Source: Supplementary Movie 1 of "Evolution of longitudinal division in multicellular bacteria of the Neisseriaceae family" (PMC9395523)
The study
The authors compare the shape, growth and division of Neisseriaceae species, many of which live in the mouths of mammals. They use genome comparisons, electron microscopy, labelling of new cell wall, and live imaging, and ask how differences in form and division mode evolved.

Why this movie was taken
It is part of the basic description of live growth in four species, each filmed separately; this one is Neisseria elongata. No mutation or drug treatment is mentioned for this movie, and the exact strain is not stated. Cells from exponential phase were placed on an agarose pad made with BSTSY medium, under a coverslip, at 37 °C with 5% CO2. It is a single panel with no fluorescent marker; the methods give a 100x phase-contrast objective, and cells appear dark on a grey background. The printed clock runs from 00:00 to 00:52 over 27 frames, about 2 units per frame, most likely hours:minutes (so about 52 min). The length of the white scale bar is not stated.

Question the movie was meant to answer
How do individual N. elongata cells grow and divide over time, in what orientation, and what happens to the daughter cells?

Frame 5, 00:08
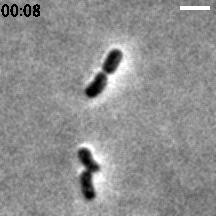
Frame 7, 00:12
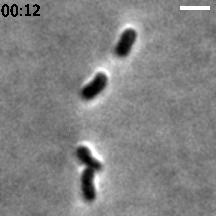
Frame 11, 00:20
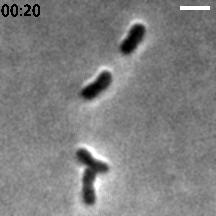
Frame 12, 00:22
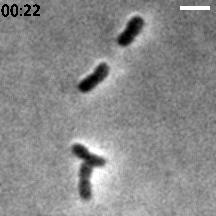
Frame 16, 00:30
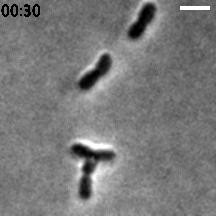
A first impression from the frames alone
When sisters jump apart, one moves and the other stays put. In the frames, each clear separation takes place within one 2-min interval, and one sister makes almost all of the displacement while the other keeps its place. The mover is the upper sister in the first event, the outer daughter of the tilted rod in the second, and the upper sister in the third; all three moves point roughly toward the top or right of the field. A symmetric recoil between equally held cells should shift both. Inference: sisters may differ in adhesion to pad or glass (for example old-pole age or pilus anchoring), one cell may pull itself away, or a weak common flow may carry the less anchored one. Only three events, so chance is possible.

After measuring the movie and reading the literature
Separating sister bacteria sometimes move by unequal amounts
When Neisseria elongata daughters came apart, one moved about three to four times farther than its sister in 2 of 3 measurable events; in the third they moved about equally and the supposedly still sister then slid farther, so this is not a rule and its cause is untested.

First, what is missing: surface grip was not measured, there are no beads, mutants or fast frames, and only three separations can be scored. The cause is therefore untested.

When a rod-shaped bacterium splits, the daughters should push equally on each other; if one is held more firmly, the other travels farther. The first reader saw three separations in which one N. elongata sister jumped and the other stayed.

The field jitters by several pixels per frame. Distant cells share that jitter (r = 0.87 and 0.94), so it can be removed. Afterwards, 2 of 3 events are one-sided. In the first, the upper sister moved 11.8 px and the lower recoiled 4.1 px; the lower looked still partly because jitter cancelled its recoil. The upper moved about 11 px more in the next interval. In the third, the sisters moved 9.8 and 2.2 px. The second event goes against the claim: 6.4 against 5.2 px, and in the next two minutes the supposedly still sister slid 16.4 px while the supposed mover went 1.9 px. A fourth separation drove its visible daughter down and left, but its sister is out of view. There is no common direction.

In 3 of 3 events the sisters moved in nearly opposite directions along the cell axis. This fits a mutual push against unequal resistance better than flow. Resistance could come from surface grip or neighbours. In the second event, a stalk daughter emerges into the space left by the swinging sister, so contact is a likely cause there.

I tested whether the old pole is the anchor. In 2 of 3 tracked rods the outer pole moved much less than the inner end (4.8 against 19.6 px, and 3.1 against 24.3 px). But pure old-pole anchoring limits the ratio of centre shift to elongation to 0.5. The middle rod gave 0.77-1.38, so it also slid bodily; the tilted rod gave 0.27-0.66; the top-right rod moved old pole first (-2.7 to -3.4). Old-pole anchoring is thus at most a partial account. Whole-cell sliding leaves pilus pulling open.

The paper shows this upper pair in Supplementary Fig. 2b as an example of division, without measuring displacement; Figs 2 and 7 show no live separation, and I found no text on it. The nearest known work is PMC5856753: old-pole adhesion and rapid post-septation repositioning of E. coli on agarose. What remains here is an unequal displacement in 2 of 3 separations of another species, too few to establish a bias. Movies 2-4 contain no free separations. Many tracked divisions with known pole age, fixed beads and pilE mutants would decide.

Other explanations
1. Neighbour geometry: about 20% as the main cause overall, likely for E2. In frames 20-21 the upper stalk daughter, previously partly hidden under the T bar, separates from its sister and appears full length in the space left by the left T daughter, which swings out at the same moment. Cause inferred. Against: E1 and E3 sisters have no visible touching neighbour. 2. Pilus pulling or another self-propelled motion by one cell: about 15%. For: whole-cell translation of the top-right rod (19-31 px, frames 7-15) and the E1 mover's further 11 px after visible contact was lost; N. elongata has type IV pili (PMC3120873). Against: antiparallel vectors; piliation in this movie unknown. 3. Common flow: about 3%. E2's sister, E4's daughter and E1's sister move down or left. 4. Stage or registration artefact: about 2%. Jitter exaggerates the sister's stillness, but ratios of E1 and E3 survive correction. Chance variation is compatible with any of these: with 3 events no bias can be established. Fast fracture of the wall is unresolved at 2 min and would not itself explain inequality.

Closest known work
Nearest: PMC5856753 (opened). E. coli between glass and agarose adheres more strongly at the old pole; P. aeruginosa also shows asymmetric adhesion; E. coli sisters reposition rapidly after septation, with magnitude related to adhesion asymmetry. Same geometry and a similar event. Differs: other species, ablation and mutants, reciprocal repositioning; its index is capped at 0.5, which 2 of 3 rods here break. What is left as new is only the unequal displacement in 2 of 3 separations in N. elongata. PMC2818839 (opened): substrate interaction shapes arrangement of E. coli daughters; sliding side by side, no mover/stayer comparison. PMC3120873 (opened): N. elongata type IV pili, apparently from one end (authors say location needs quantification), needed for glass adherence; no division movies. PMC4999543 (opened): no fast mechanical separation in the Proteobacteria tested, including N. sicca. PMC9568603 (opened): pili and flagellum active during Caulobacter separation, an intrinsically asymmetric division.

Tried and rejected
Background-only phase correlation for drift (0-2 px; disagreed with coherent cell motion; not used). Fixed-threshold blobs merged touching sisters; replaced by watershed and rigid template registration. 'All movers go to top or right' fails as a rule (E2 sister, E4 daughter). 'Each within one 2-min interval' fails for E1 and for E2's left daughter. Old-pole anchoring as a general account: tested with three reference choices and several windows; the slower outer pole holds in 2 of 3 rods, but the index exceeds the 0.5 limit in the middle rod and reverses in the top-right rod, so it was downgraded. My first draft gave this reading more weight.

